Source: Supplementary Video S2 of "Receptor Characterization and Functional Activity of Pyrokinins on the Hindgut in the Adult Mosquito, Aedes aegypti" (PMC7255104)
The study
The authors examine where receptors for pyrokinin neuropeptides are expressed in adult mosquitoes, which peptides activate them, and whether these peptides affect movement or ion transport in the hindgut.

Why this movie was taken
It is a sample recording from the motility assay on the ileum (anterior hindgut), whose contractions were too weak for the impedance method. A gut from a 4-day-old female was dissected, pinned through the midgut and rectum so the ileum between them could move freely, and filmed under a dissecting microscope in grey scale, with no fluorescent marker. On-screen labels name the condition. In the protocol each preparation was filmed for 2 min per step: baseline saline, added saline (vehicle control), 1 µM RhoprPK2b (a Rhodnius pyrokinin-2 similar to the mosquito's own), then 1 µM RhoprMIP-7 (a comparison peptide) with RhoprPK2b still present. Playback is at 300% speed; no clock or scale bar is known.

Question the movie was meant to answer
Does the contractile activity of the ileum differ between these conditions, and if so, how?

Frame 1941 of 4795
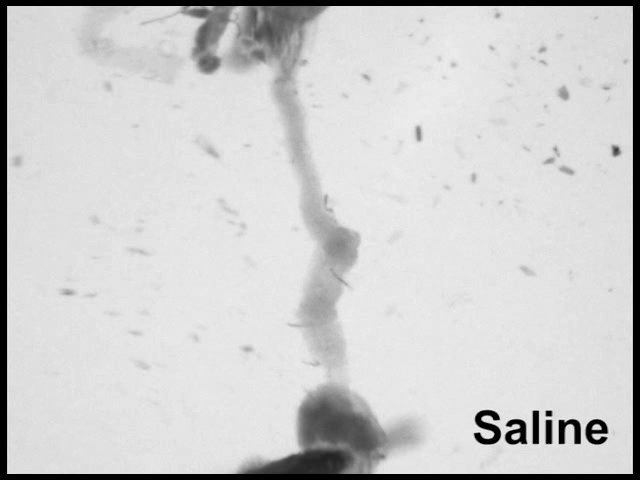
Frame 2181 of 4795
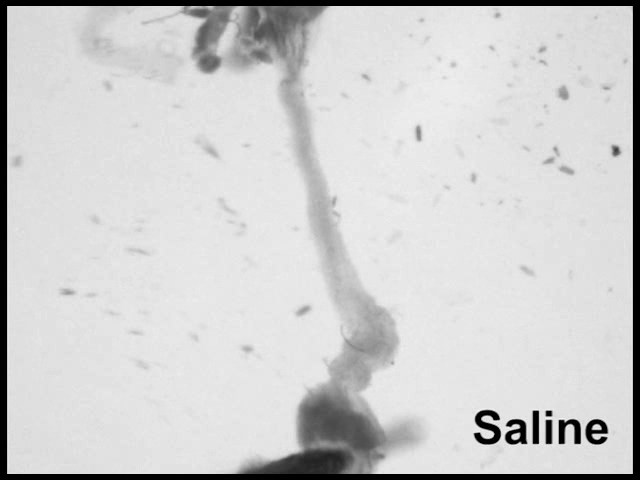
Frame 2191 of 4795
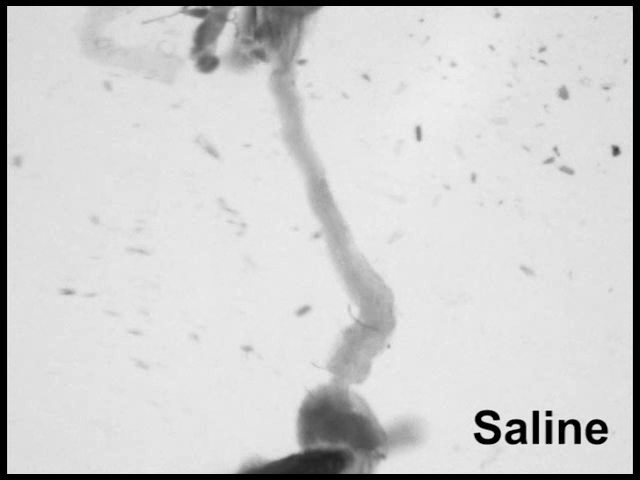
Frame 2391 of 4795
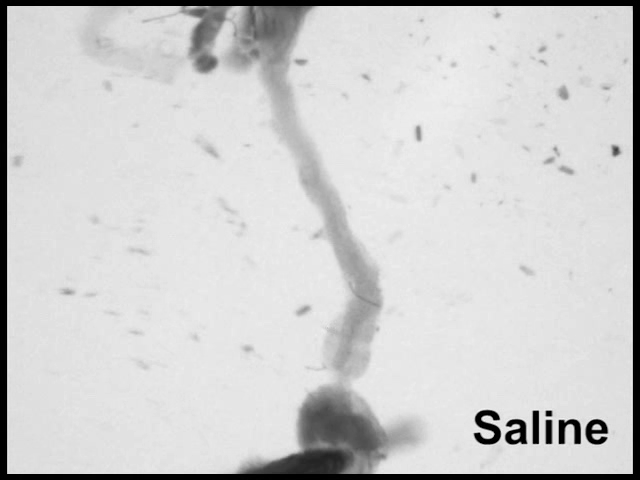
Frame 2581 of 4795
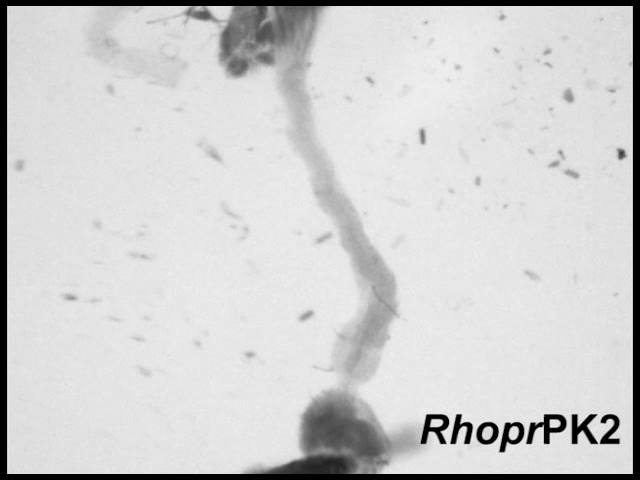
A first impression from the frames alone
Each clear pylorus-origin wave follows a posterior contraction, suggesting a posterior-to-anterior trigger. In saline a posterior contraction at 1841–1849 precedes the anterior bend at 1873. Under RhoprPK2b, 2865 precedes 2913 and 3385 precedes 3425. With both peptides, posterior shortening and funnel darkening begin almost together near 3857 and 4551–4561. Posterior shortening visibly pulls the anterior tube straight and draws the funnel toward the rectum, so stretch of pyloric muscle could start the next wave; a neural or muscle signal running forward is an alternative. Several dense posterior contractions (1505, 2001, 2585) had no wave reported after them, so a pull is not sufficient. Stretch-evoked contraction is known in visceral muscle generally; its role here is a guess.

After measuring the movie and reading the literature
Rear gut contraction often precedes front contraction
In one pinned mosquito hindgut, three of five strong squeezes at the front end clearly followed a strong or mild contraction at the rear by 1 to 5 seconds, but the rear usually contracts without any such follow-up, and nothing measured shows that the rear contraction triggers the front one.

No experiment here tests cause. The junction was not clamped, nothing was pulled and nerves were not blocked, so a trigger cannot be shown from these films. What can be checked is order.

The mosquito ileum hangs between a pinned midgut and rectum. From time to time its front end, at the pylorus, tightens into a dark knot and a bend then travels to the rear. Five such knots stand out, at frames 1849, 2913, 3425, 3849 and 4561, away from clip joins. In three of five a separate rear contraction clearly comes first: 1841, 2865 and 3385. At 3849 the knot comes before the dense rear contraction, although a milder one began at 3769 and had largely relaxed. At 4553-4561 the tube moves almost together; field splitting shows movement before the knot but not which end led.

Against random times over the film, the most generous count, five of five, is unusual (p 0.008). It counts a relaxation at 3833 as an onset. Inside bouts it is ordinary (3.8 of 5 expected, p 0.25), and stricter thresholds weaken it. Five events give little power. Most rear contractions, 28 of 36, have no pyloric event within 80 frames.

Rear contraction does draw the front of the tube backwards. The pull was 8-30 pixels in six followed cases (median 11) and 9-39 in nine unfollowed ones (median 19; p 0.19). Three further unfollowed contractions hardly pulled at all and were left out of that test; including them gives a median of 16.5. Pull size therefore neither supports nor excludes stretch. No forward-moving contraction was seen, at 0.8 s sampling.

In the companion movie four saline or baseline bouts are led by larger front motion, while in three of three pyrokinin bouts the rear peak comes first, though front motion has already begun. The pylorus is partly hidden there.

The simplest reading, an inference, is that both ends share bouts of excitability and either may lead. The source paper counts only rate, duration and interval; its Fig 2 shows axons along the ileum and round the pyloric valve. The nearest opened work, in chick embryos, finds that cloacal contractions pull the hindgut but rarely start waves; crayfish hindgut shows waves both ways. What is left as new is a description in one mosquito gut, with exceptions. A weak rear-first habit under pyrokinin is possible, but two preparations in fixed order cannot show it.

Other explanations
(a) Stretch of pyloric muscle starts the wave (0.10). Seen: the anterior tube is drawn back 8-30 px in followed cases. Against: strong pulls also occur without a wave; 2585 is held about 60 frames with none; the 3769 contraction had largely relaxed when the knot appeared at 3849. For: three unfollowed contractions (201, 401, 1385) pulled little or not at all. The direct test, clamping the junction, cannot be run.
(b) A forward-running muscle or nerve signal (0.15). For: delays of 0.8-5 s; axons join the regions. Against: lags vary (8, 48, 40, 80 and 8 frames or less); no forward-moving contraction was seen in the kymograph, but sampling is too coarse to exclude a fast one.
(c) Two independent oscillators (0.10). For: most posterior contractions are unfollowed (28 of 36). Against: both ends share silences of several hundred frames, e.g. about 4000-4550.
(d) Video artefact (under 0.05). Label changes at 1201, 2401, 3601 and a disturbance at 3801-3809 were excluded; none coincides with an event.

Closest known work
Nearest, opened: PMC10245550, chick embryo hindgut. Cloacal contraction pulls the hindgut, yet evoked cloacal contractions start very few hindgut waves (median 0%, mean 6.3%), while waves do trigger the cloaca. Same question; differs in animal and in being a controlled test; its answer is against a pull trigger.
PMC12173514 (opened, passages): crayfish hindgut shows both wave directions with posterior-to-anterior preference. Same: an arthropod hindgut with either direction; differs: no rear contraction followed by a front-origin wave.
PMC12928595 (opened, passages): Aedes RYamide axons from the terminal ganglion over rectum and ileum to the pyloric valve; a route, no wave timing.
PMC6602202 (opened, passages): Bombyx ileum contraction by kymograph at one constriction.
PMC2944847 (opened, passages): mosquito abdominal contractions come in bouts; not hindgut.
PMC8874353 (not opened; abstract): chick gut wave origins.
Left as new: only the description of the order of front and rear activity in one mosquito ileum, with exceptions. Older mosquito hindgut studies outside the open library were not checked.

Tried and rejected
Dense optical flow failed: residuals often above 0.8 and 0-2 px where frames visibly move tens of pixels; discarded. Template matching replaced it, with a synthetic control; mid-gut matches (rows 200-250) hit search limits and were not used, nor was the 3841-3857 pair, whose row-110 match was -25 px. Field splitting of frame 4553 shows movement before the knot but does not order the ends. Video 1 region motion mixes contraction with sideways swing. Not run: a formal test of which end starts every bout in both movies (call limit, and most starts fall in one sampled frame).

